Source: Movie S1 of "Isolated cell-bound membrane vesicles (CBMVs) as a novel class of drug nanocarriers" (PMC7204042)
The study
The authors detach cell-bound membrane vesicles (CBMVs), which sit on the surface of cultured human umbilical vein endothelial cells (HUVECs), using brief 0.1% Triton X-100 treatment, gentle PBS washes and centrifugation. They test whether these vesicles can be used to carry the antitumour drug doxorubicin.

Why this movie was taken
It accompanies the still confocal images of the isolated vesicle preparation after the drug-loading procedure (mixing with doxorubicin, pulsed ultrasonication, incubation at 37 °C, dialysis to remove free drug). No whole cells are intended to be in the sample. It is a single panel that appears to be a merge of differential interference contrast (grey) and fluorescence (green, excited at 488 nm). Green reports doxorubicin, which is itself fluorescent; no other dye is described for this sample. Scale bar 20 µm. The file has 113 frames; frame interval and total duration are not stated, and no clock is printed.

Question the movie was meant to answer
Where is the doxorubicin fluorescence relative to the particles seen in the grey image, and what do the particles and the signal do over time?

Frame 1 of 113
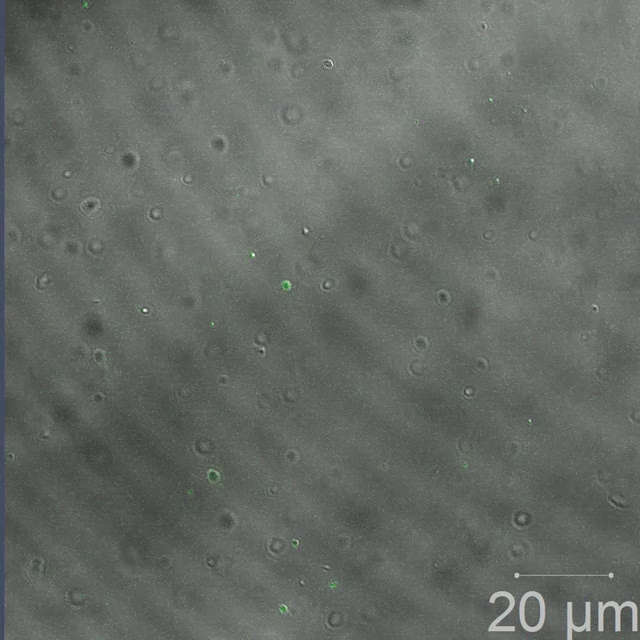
The sample is a suspension of cell-free vesicles that once sat on the surface of endothelial cells. Such vesicles generally consist of a lipid bilayer around a small volume of cytoplasm, with no machinery for steering or swimming, so any motion should come from diffusion, settling or fluid flow. Doxorubicin is an amphiphilic weak base that can insert into membranes, bind anionic phospholipids and enter the lumen; sonication probably helps by briefly opening the bilayer. The movie asks whether the drug stays with the particles as they move.

At the start, the preparation is dispersed and very uneven in size, from specks near the resolution limit to round bodies about 2–4 µm across, with no intact cells. Doxorubicin is concentrated in only a minority of particles. In one larger vesicle the signal covers the whole body, and its bright grey outline only makes it look like a rim; another about 2 µm wide is more strongly filled, and several tiny particles appear as points. Colour is stored too coarsely here to separate drug in the membrane from drug in the lumen. Most round bodies show little signal. Many lie out of focus, where a thin confocal section would miss their drug, but some sharply focused ones are also dim, so loading is probably uneven. Points without a clear body in the grey image could be small vesicles, drug aggregates or membrane fragments. A single frame cannot show movement or retention.

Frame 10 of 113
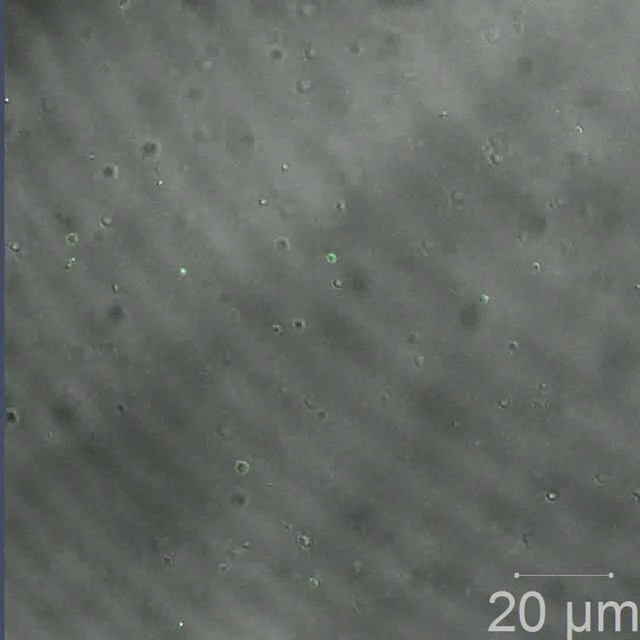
The vesicles are carried along by the fluid while they jitter and change depth, and doxorubicin travels with them. The bright vesicle near the middle of the field moves about 11 µm toward the upper right and the larger labelled one about 6 µm, mostly rightward, as do several dim neighbours. That shared direction points to weak flow; the unequal distances probably reflect diffusion and differences in depth.

One drug-bearing particle starts as a point, opens into a labelled body about 2 µm wide, then fades to a faintly fluorescent grey body. It most likely drifted through the thin confocal section, cap first and then equator; loading and release would be harder to reconcile with its simultaneous change in apparent size. To its left, a refractile, unlabelled point gains doxorubicin signal in one frame and keeps it while moving about 11 µm toward the upper right.

Points may therefore be caps of larger vesicles, and dimness in one frame need not mean poor loading. The labelled bodies look ringed mainly because a bright grey outline surrounds a dark centre, so their appearance does not tell membrane drug from luminal drug.

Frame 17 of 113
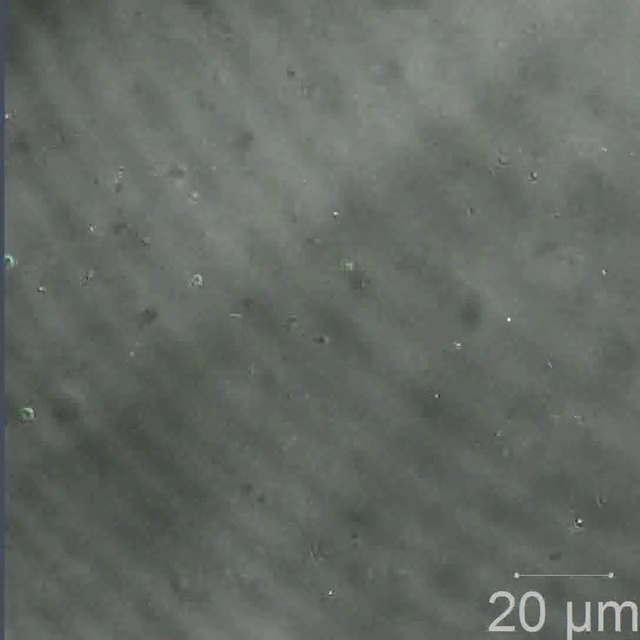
The vesicles are still carried passively, but the drift now differs from place to place. The central drug-bearing vesicle and the bright point well to its left each shift about 3.5 µm toward the lower right, and others move 7–8 µm that way, while a vesicle at the left edge moves 5–6 µm toward the upper right. Opposite vertical movements argue against one steady flow or stage drift alone; weak convection, or settling combined with flow, is likelier.

The population looks thinner, but this does not show vesicles leaving, sinking or lysing. The fine grain of the background fades together with the faint vesicles, so the recording itself has lost the detail needed to show them, while most strongly refractile bodies remain.

The drug signal is affected in the same way. A labelled vesicle at upper left loses its signal in one frame and regains it in the next. The bright point loses doxorubicin signal before its body opens into a sharp, nearly unlabelled ring, but bleaching, drug loss, depth and this loss of image detail cannot be told apart here. Neither loading nor retention can be judged from the missing signal.

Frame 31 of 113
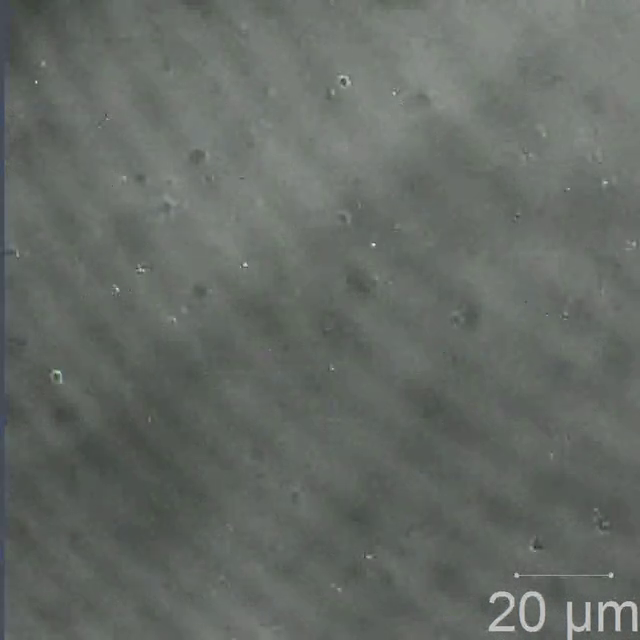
Doxorubicin stays associated with at least two vesicles after their signal disappears. The labelled vesicle near the left edge travels about 10 µm toward the upper right. Along the way it loses its fluorescence, becomes a dark body, then shows doxorubicin again at the end. The bright point left of centre, recently dark, moves about 10 µm the same way and shows drug signal for three frames before losing it again. Bleaching or permanent drug loss would not reverse, and reloading is unlikely after dialysis, so both still carried drug. Why the signal vanished is less certain: passage out of the section is plausible, but the recording keeps little faint detail in this interval and leaves a stale patch of drug signal behind one moving vesicle.

The central vesicle shifts about 7 µm the same way, brightens in one frame, then shrinks to a point with little doxorubicin signal. A round body near the top instead moves about 11 µm, mostly rightward, and ends sharply focused but unlabelled. These differing paths argue against stage drift alone and fit local flow plus diffusion. Few vesicles now show drug, but that count cannot measure loading or release.

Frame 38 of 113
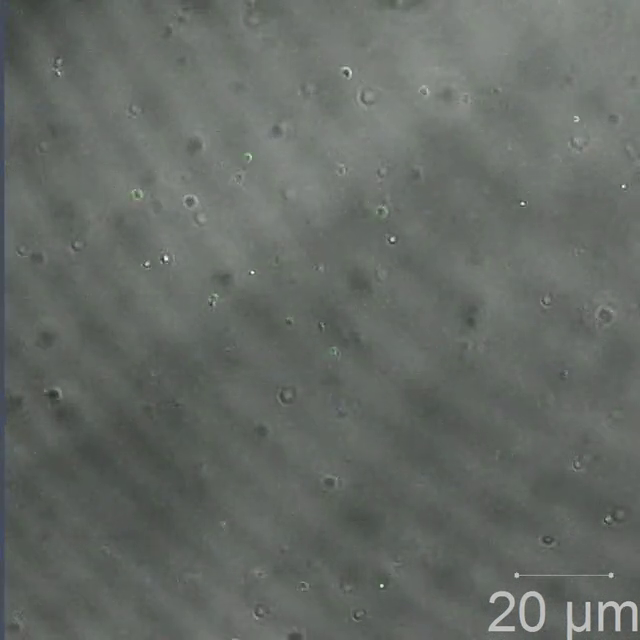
More vesicles and more drug signal become visible, but mainly because the recording regains detail. Faint bodies across the whole field sharpen together within a single frame, too abruptly and too widely for bulk vertical flow or many separate diffusion events. New particles are unlikely to have formed.

The clearest biological case is a grey, unlabelled ring just above the field's centre. It gains doxorubicin signal, dims, then keeps its signal while moving about 7 µm, mostly rightward. Drug and body therefore travel together over several frames, which favours drug associated with the vesicle. Another vesicle, to its lower left, becomes labelled in the same frame as the general gain in detail, so its timing says nothing about depth.

The left-edge vesicle loses its regained signal after the first frames and drifts 3–4 µm downward as a dark-centred body. Its grey appearance changes along with the signal, so it has probably left the section again.

One sharp round vesicle at upper left stays unlabelled over several frames, so poor loading is plausible, though a position outside the section could also hide its drug. The earlier scarcity of labelled vesicles should not be read as drug loss.

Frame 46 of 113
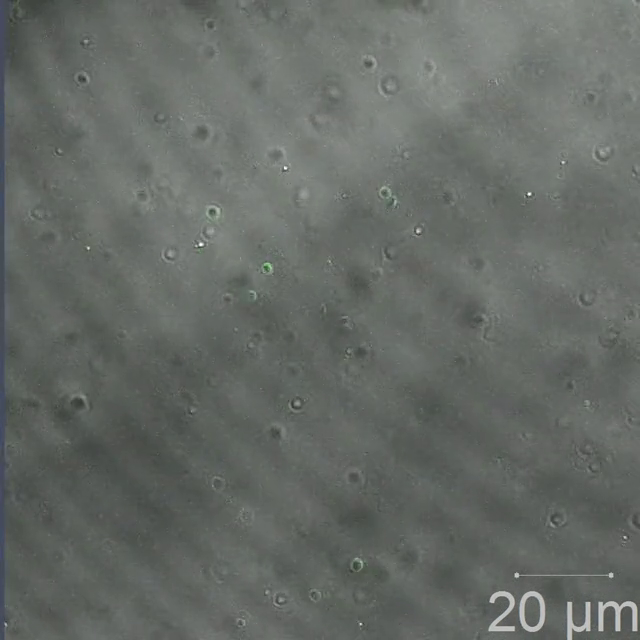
Vesicles keep drifting through the thin fluorescence section, and what looked like unlabelled specks turn out to include drug-carrying vesicles. A refractile, unlabelled point left of the field's centre moves about 3 µm, becomes a compact doxorubicin spot, then opens into a labelled body about 2 µm wide. It is the same bright point that carried drug near the start and flashed again later, so its drug has outlasted long dark spells. Another near the bottom does much the same while moving about 7 µm toward the upper left. The likely order is out of section, then cap, then equator. A labelled vesicle at upper left appears to run the reverse course, ending as an unlabelled point.

The sharp upper-left ring that seemed poorly loaded in the last note gains doxorubicin signal, loses it, then shows it again, so it was a drug carrier all along.

Their differing paths fit local flow plus diffusion. The labelled vesicle above centre now has a close neighbour; whether they adhere or merely overlap is unclear.

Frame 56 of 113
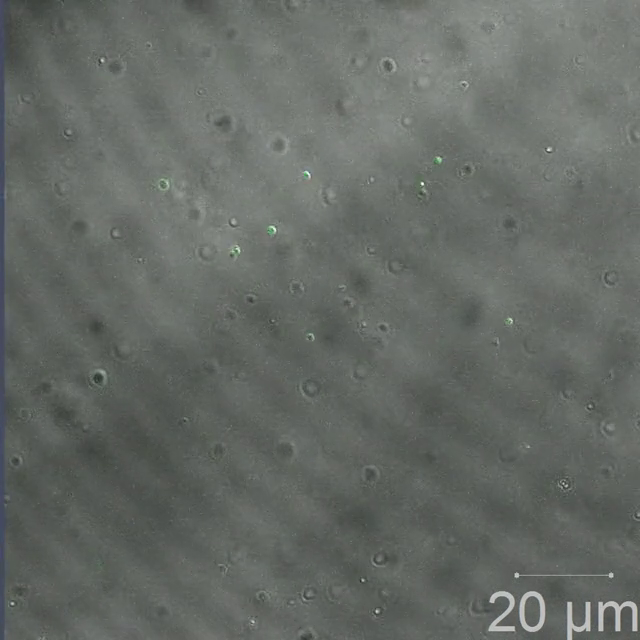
Vesicles keep crossing the fluorescence section, and one now shows an almost complete passage. The bright vesicle left of the field's centre goes from a small labelled body to a wider, dark-centred one, then to a compact spot, while rising about 8 µm. Equator to cap is the likely reading, and drug stays with this body throughout.

Refractile, unlabelled points again prove to carry drug: one to its upper right and another right of centre, which rises about 10 µm, both gain doxorubicin signal late. A grey body at upper left gains signal, nearly loses it, then recovers it. Conversely, the bottom vesicle drifts about 5 µm rightward, shrinks to a refractile point without signal and reopens as a grey outline; its change in appearance makes a change in depth likelier than release, though bleaching or loss remains possible there. The left-edge vesicle, long dark, stays a dark-centred body and shows only a trace of signal at the end.

One refractile body opens into a lobed, drug-bearing shape travelling about 7 µm rightward as a unit. It may be a few adherent vesicles, perhaps aggregated by centrifugation or sonication, or one vesicle seen out of focus.

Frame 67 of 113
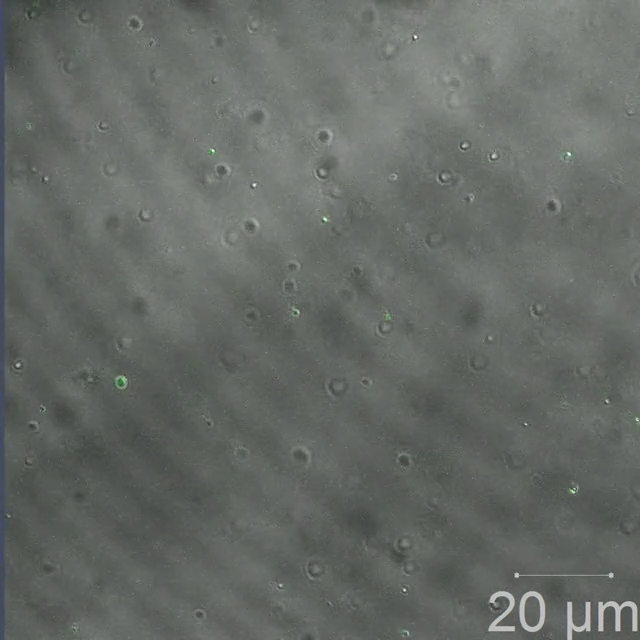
Drug-carrying vesicles keep cycling through the confocal section, and the clearest case is the left-edge vesicle that showed drug twice before and then stayed dark for more than twenty frames. It gains strong doxorubicin signal early, shrinks to a compact spot midway, then widens again with signal over the whole body, drifting about 5 µm rightward. Return after so long a dark spell means the drug had not been lost, and shrinkage followed by recovery suggests back-and-forth movement in depth rather than a change in vesicle size.

The bright vesicle left of centre becomes a refractile, unlabelled point, then regains doxorubicin while travelling about 11 µm, mostly rightward. It is bright-centred while dark to drug, whereas the left vesicle was dark-centred, so unlabelled vesicles probably lie on either side of the section. A lower vesicle moves about 6 µm toward the upper left as its signal comes and goes, so flow varies locally.

The upper-left labelled vesicle shrinks, briefly loses its signal, then ends as a compact doxorubicin spot. A separate dark-centred ring below it shows signal only for a frame or two. The lobed body closes into a single round, dark-centred ring, weakening the idea of a cluster. A body below centre gains signal and ends grey; loss cannot yet be excluded there.

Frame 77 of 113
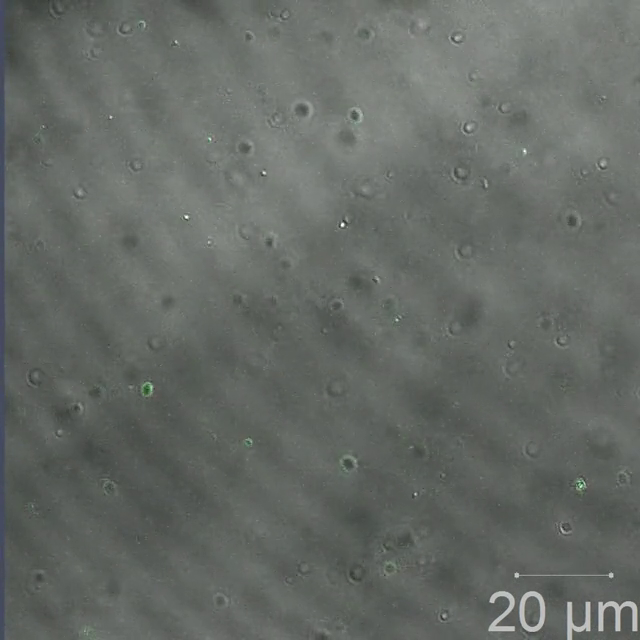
Vesicles keep bobbing through the confocal section, and the strongly labelled one on the left repeats the cycle noted earlier. It shrinks to a compact doxorubicin spot midway, twice in quick succession, then reopens with signal over its whole body, drifting about 5–6 µm mostly rightward. Repeated cycles strengthen the case for movement in depth and show no clear drug loss.

Near the centre, a labelled vesicle travels about 9 µm rightward, fades, briefly regains its signal, then ends as a grey ring. Two dark, unlabelled bodies, one above centre and one below, gain doxorubicin signal while moving roughly 8 and 10 µm: the upper one faintly at first and more clearly later, the lower one only late. Both were carrying drug out of section.

The bright vesicle that crossed from left of centre, now between them, turns into a refractile, unlabelled point and stays that way. It has gone dark and recovered before, so a position outside the section is likeliest, but bleaching or loss remains possible this time.

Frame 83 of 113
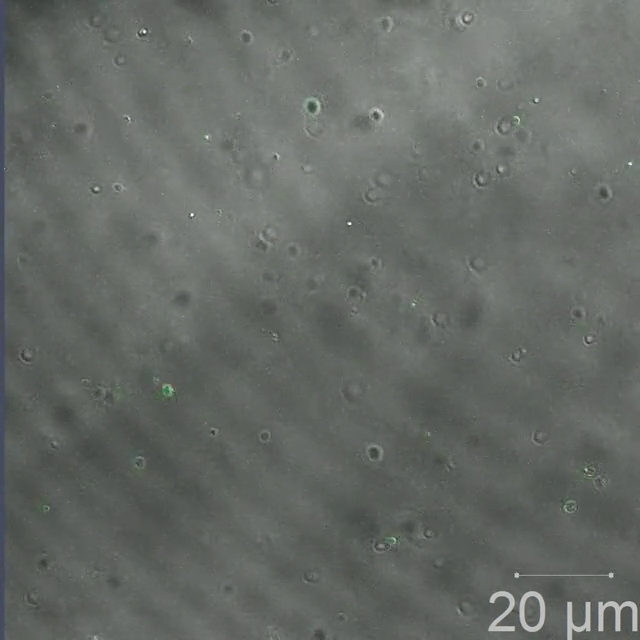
Vesicles keep trading places in the confocal section as they drift. The large dark body above centre, unlabelled until now, gains doxorubicin signal after moving only 2–3 µm. Its neighbour and the body below centre lose the signal they had just gained while travelling roughly 4 and 6 µm, yet both keep clear outlines. Near the right edge, a sharp unlabelled ring closes to a point, reopens and acquires signal while rising about 4 µm. Gains and losses side by side fit individual movement in depth better than general release or bleaching, though lasting loss from particular vesicles remains possible.

The strongly labelled vesicle on the left stays bright over about 4 µm, favouring short-term retention. The refractile point near the centre, a known drug carrier, shows a faint, one-frame flash of signal, which suggests that some drug remains but is too brief to be sure.

Two unlabelled bodies left of centre come together and then overlap while changing orientation. One has a bright centre and the other a dark one, so they probably lie at different depths and merely pass; fusion is not evident.

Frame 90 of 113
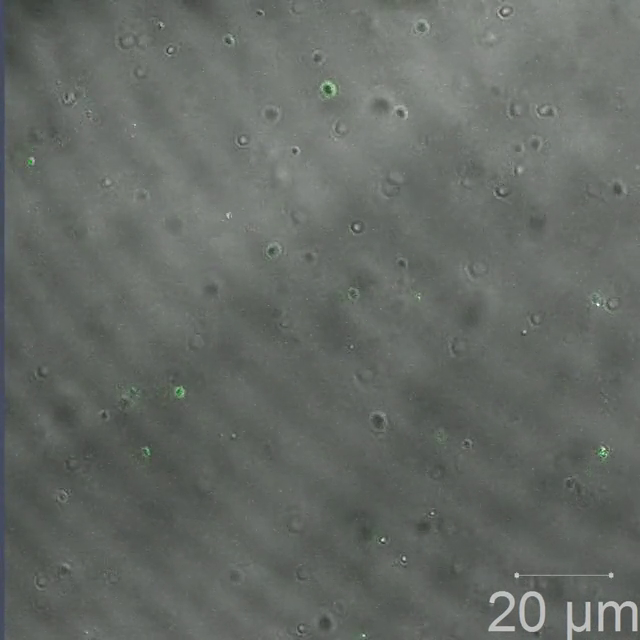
Vesicles continue to move in depth independently, and doxorubicin again reappears on bodies that had lost it. The large body above centre travels about 5 µm, nearly loses its signal partway, regains it, and ends strongly labelled. That reversal favours passage through the section over release.

Left of centre, the two overlapping bodies part: the dark-centred one becomes a round, labelled vesicle that moves 2–3 µm, mostly rightward, while its partner fades out of focus and drifts up and to the right. They had crossed at different depths, so neither adhesion nor fusion is supported. Just below centre, another vesicle gains signal and mostly keeps it while moving less than 1 µm.

Beside the strongly labelled left vesicle, which stays bright, a diffuse granular doxorubicin patch appears, about 5–6 µm wide and without a clear outline; a smaller, fainter one appears right of the large body below centre. They may be loose drug–membrane material or large bodies only grazed by the section.

The refractile central point opens into a sharp, unlabelled ring with a bright centre, so this known carrier probably sits outside the section. The large body below centre rises about 7 µm without clearly regaining its signal, and the upper body's neighbour also stays dark; depth, bleaching or loss could explain these.

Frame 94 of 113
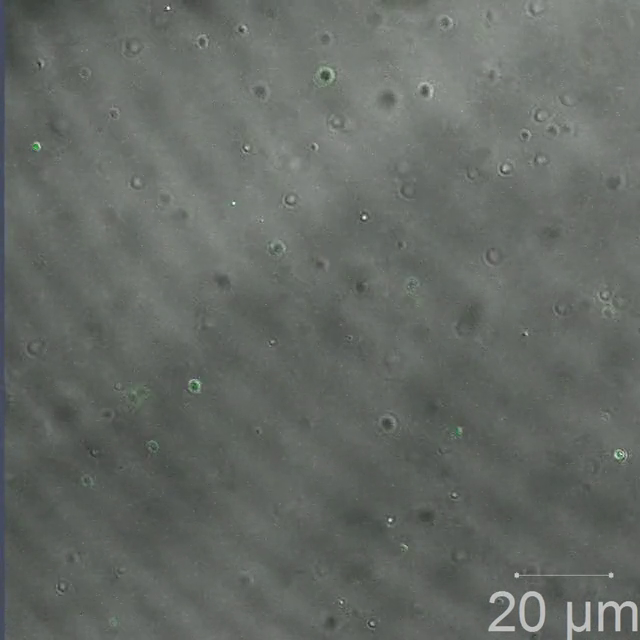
Vesicles keep bobbing through the confocal section, some within a few frames, and doxorubicin stays with those that can be followed. The large body above centre moves about 3 µm upward; partway its signal collapses to a compact spot, then spreads again over a wide but dimmer, dark-centred body. Passage from equator to cap and back fits best, and the dimming need not mean drug loss.

Two neighbours below centre diverge. The left one nearly loses its signal, regains it, then fades into a dark, defocused body, while the point beside it opens into a faintly labelled vesicle. At upper right, an unlabelled body shows brief signal and turns grey again.

The strongly labelled vesicle on the left keeps its signal over about 3–4 µm, and the granular patch beside it persists without an outline. By contrast, the central sharp ring shrinks back to a refractile point without detectable doxorubicin, and the large body below centre stays unlabelled. Both carried drug earlier, so poor loading is not the reason; movement out of the section, bleaching or loss remain possible.

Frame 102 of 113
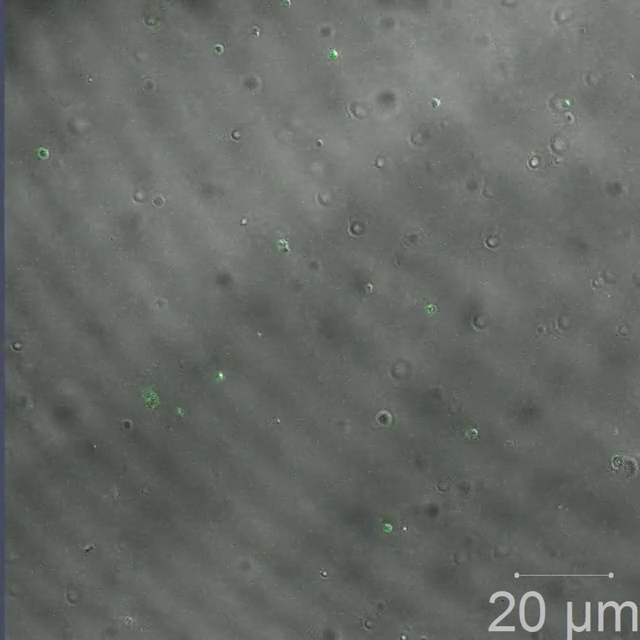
The vesicles keep moving in depth, and one doubtful case is now resolved. The large body below centre, which the last note left as possibly depleted, shows doxorubicin signal for about five frames while shifting only about 1 µm, then returns to a grey ring. It still carried drug, so complete loss does not explain its earlier darkness.

A sharp body at upper right and a refractile point near the bottom also gain signal. The labelled body above centre shrinks to a compact spot, probably its cap, while moving about 5 µm. The long-followed vesicle on the left behaves similarly: over about 6 µm it shrinks to a refractile point with little signal, then recovers part of it. A separate vesicle at upper left stays bright throughout, favouring short-term retention. The central body opens, closes and reopens as a bright-centred ring without detectable drug; it was strongly labelled earlier, so it has left the section, bleached or lost drug.

At lower left, the granular doxorubicin patch is about 5–6 µm wide and still lacks a clear outline; it may be a grazing section through a large body or a loose drug–membrane aggregate. Near the right edge, two bodies overlap for several frames while changing their relative positions, so adhesion is possible but not shown, and fusion is not evident.

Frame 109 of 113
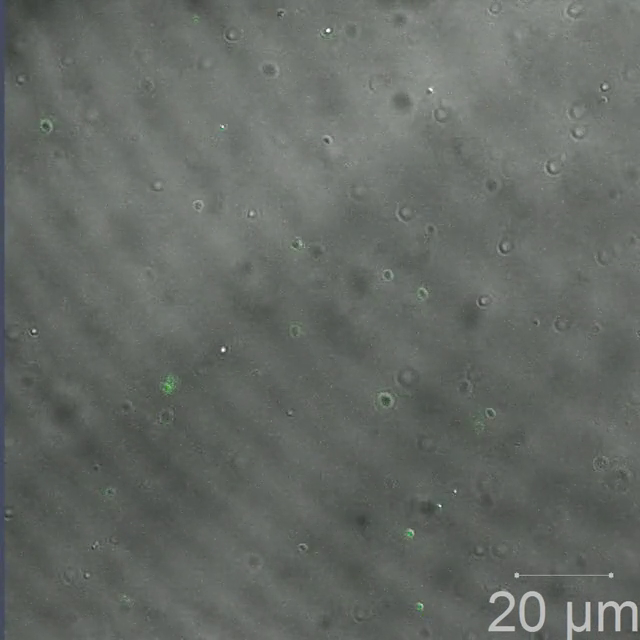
Vesicles keep moving through the thin confocal section, more of them drifting upward than downward, with differing sideways shifts, and doxorubicin remains associated with several. The large body below centre gains signal again while rising 3–4 µm and keeps it for several frames, confirming that it is a drug carrier. A vesicle left of and above centre goes from a labelled body to a compact spot, turns into an unlabelled ring, then recovers faint signal, which favours passage in depth over release. To its upper left, a grey ring closes to a point, briefly shows drug and reopens unlabelled about 9 µm away, so a dark ring need not be empty.

The long-followed left vesicle rises about 5 µm as a refractile point while its signal wanes to nothing. Depth is the likeliest cause, as with other bright points, but it has not recovered, so loss or bleaching remains possible. The separate upper-left vesicle dims at the end as it widens into a dark-centred ring.

The granular patch drifts 4–5 µm and becomes more compact and brighter without gaining an outline. Its persistence makes a loose drug–membrane aggregate likelier than a brief grazing section. The right-edge bodies separate, weakening the earlier suggestion of adhesion.

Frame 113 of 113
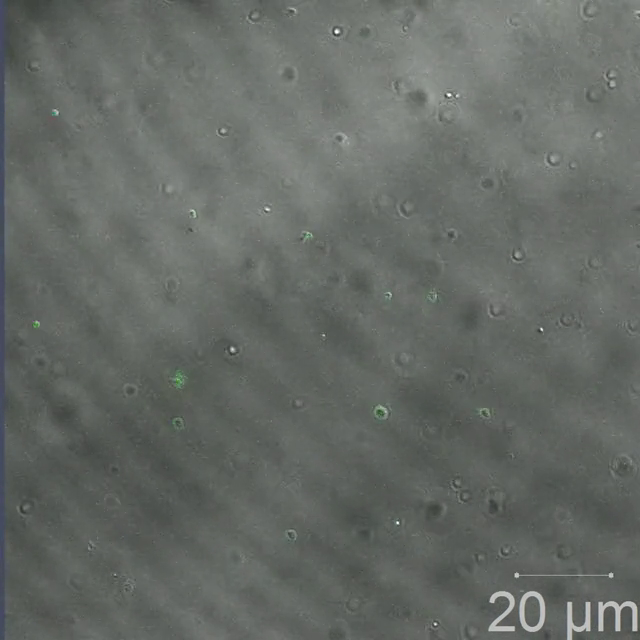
The vesicles are still moving passively in depth, and doxorubicin comes and goes from view without any general loss. The large body below centre drifts 2–3 µm downward, nearly loses its signal midway, then regains it as a tighter, brighter body; this second recovery again favours passage through the confocal section over release. The dark ring just below the granular patch regains drug signal, and the upper-left vesicle recovers its signal and shrinks to a compact spot. A bright-centred, unlabelled body at the left edge tightens, gains strong doxorubicin signal, opens and closes to a spot, so such bodies can carry drug. The long-followed left vesicle and the central body both end bright-centred and unlabelled; depth probably hides their drug too, but neither has recovered. Two bright vesicles near the bottom also end as refractile, unlabelled points, where loss or bleaching cannot be excluded. The granular patch persists without an outline, still fitting a loose drug–membrane aggregate.

Overall, the movie shows doxorubicin travelling with many vesicles, the signal coinciding with the whole body. Whether it sits in the membrane or the lumen is not resolved. Flow and diffusion explain the motion. Without a membrane marker or known timing, the movie cannot establish loading efficiency or long-term retention.

